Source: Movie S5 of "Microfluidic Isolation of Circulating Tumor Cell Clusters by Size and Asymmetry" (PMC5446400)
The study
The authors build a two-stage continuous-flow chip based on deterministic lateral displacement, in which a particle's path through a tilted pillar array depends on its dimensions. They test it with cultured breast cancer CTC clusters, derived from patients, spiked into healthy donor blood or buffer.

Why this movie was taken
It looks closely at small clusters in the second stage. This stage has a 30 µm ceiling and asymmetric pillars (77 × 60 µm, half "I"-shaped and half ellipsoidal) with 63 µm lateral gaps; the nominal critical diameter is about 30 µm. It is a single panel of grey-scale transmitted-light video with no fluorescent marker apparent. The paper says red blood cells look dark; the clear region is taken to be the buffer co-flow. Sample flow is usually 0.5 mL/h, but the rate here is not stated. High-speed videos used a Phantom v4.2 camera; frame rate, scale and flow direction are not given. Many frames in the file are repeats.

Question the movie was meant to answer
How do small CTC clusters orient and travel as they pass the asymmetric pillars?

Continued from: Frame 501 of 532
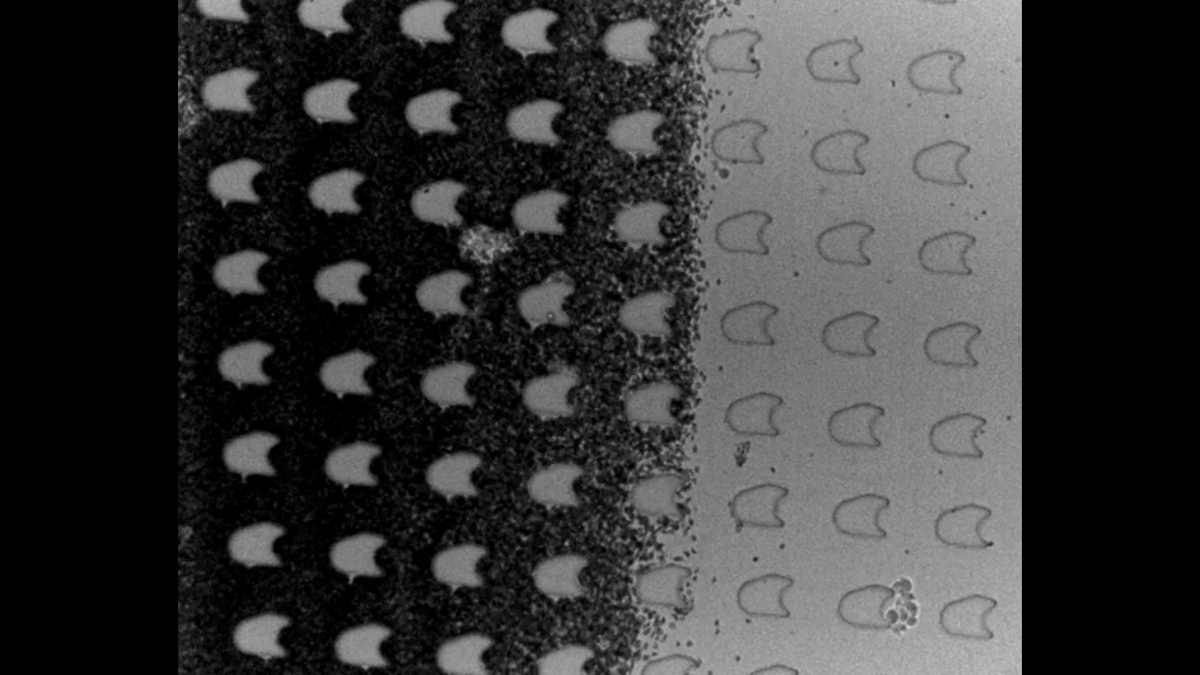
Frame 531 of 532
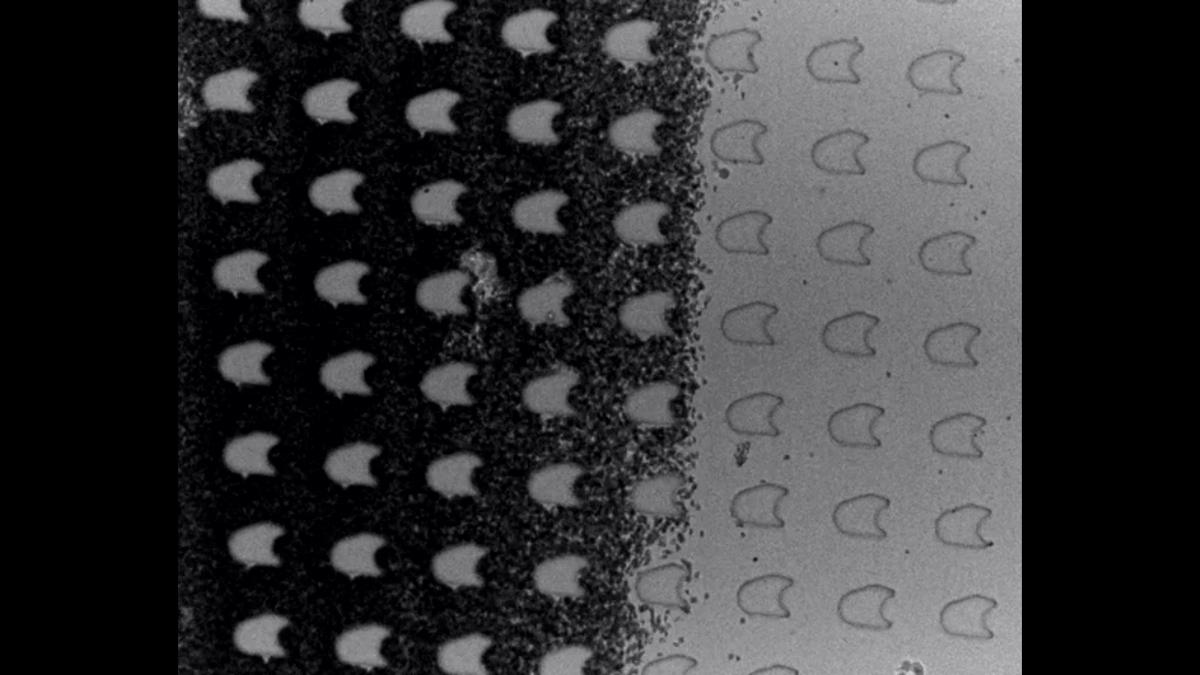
The second cluster leaves the field still tumbling and still in its bumped lane, with about nine cells joined when last fully visible (frame 517). It passes the seventh notch lengthwise, speeds up to nearly twice its pace at the corner, swings obliquely and lies nearly across the flow by frame 521, as it did after the sixth. Its cells draw together again, from nearly 90 to about 70 µm long. Shear beside the notch and flow bending behind the pillar remain the likely drivers.

In the blood, the granular mass meets the next pillar, slows to about half and narrows from a rounded clump into a bent, lengthwise strand beside the notch. A thin thread runs ahead to a paler patch behind the pillar. Speeding flow in the gap probably stretches the mass. It stays on the notched side of its column, consistent with bumping, although its makeup remains unknown.

Together, the movie supports small clusters rotating repeatedly yet keeping their lane, rather than holding one fixed orientation.

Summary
Pillars sort cells by effective size. Red cells, far below the roughly 30 µm critical diameter, mostly follow the average flow and stay beside the buffer, while multicellular clusters, held together by cell-cell adhesion, keep to the tilted pillar lane. A cluster of about five cells enters by frame 19, already in buffer, and tumbles past successive notches (frames 64–281). Pillars slow it and push it outward most clearly at frames 112–130, 203–221 and 241–251, while the blood keeps moving. A looser cluster of about nine cells enters by frame 271 and does the same until it leaves the field (frame 531), with pushes at frames 380–392, 453–459 and 486–501. Neither visibly loses cells. Uneven shear beside each notch, plus flow bending behind the pillar, probably turns them; wall contact or lubrication probably displaces them. Red cells spill one lane into buffer from about frame 149, peak near frame 196, and largely retreat by frame 423. A granular mass deforms within the blood from about frame 262, moving more slowly than the blood around it. Apart from two held stretches (23–63, 284–325), the movie plays evenly, each camera frame lasting six file frames. Relative speeds can therefore be compared, but true speeds cannot, because the camera rate is not given.

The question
Small clusters do not hold one orientation. They rotate in a consistent sense, often lengthwise beside the notch and nearly across the flow in the gap (frames 91–131, 158–191, 476–521). The first makes almost exactly a half-turn per pillar, so its lone end cell alternately leads and trails. The second makes only a half-turn over its first two pillars, then about one per pillar. Both drift inward behind a pillar, then slow and slide outward at the next upstream corner, keeping their tilted lane (203–221, 241–251, 486–501). At these bumps the clusters are usually oblique, so they span more than their narrow dimension. The paper's round-pillar movie (S3) supports a role for pillar shape: there a small cluster mostly rocks, gains about one net half-turn in roughly ten pillars, and drifts across columns to the waste side. I-shaped posts likewise rotate non-spherical particles and raise their effective size in other arrays (PMC4785430). The answer is clear for two clusters but limited: no marker confirms identity, both were already in buffer, and vertical rotation is unseen.

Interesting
1. The first cluster turns almost as a rigid body, its cells keeping their neighbours, whereas the second opens, narrows to a waist and rounds up without parting (frames 405–521). Its junctions may act as hinges, letting clusters deform without dissociating. I am confident of the difference, less so of the mechanism. Test: label membranes and E-cadherin or desmosomal proteins, then weaken adhesion by calcium chelation or blocking antibodies.

2. The granular mass stretches, compacts and becomes a bent strand, with a thread running ahead of it (frames 423–531). It could be a platelet–leukocyte aggregate, a loose tumor cluster or, less likely, a cell-poor pocket. I am confident that it deforms, unsure of its identity. Test: stain for CD41, CD45 and EpCAM, and run unspiked blood.

3. Red cells advance about one lane, then retreat (frames 149–423). A temporary change in blood–buffer flow balance is likely, perhaps because aggregates raise local resistance; that cause is a guess. Test: record inlet pressures and interface position with and without added aggregates, and measure red cell carryover.

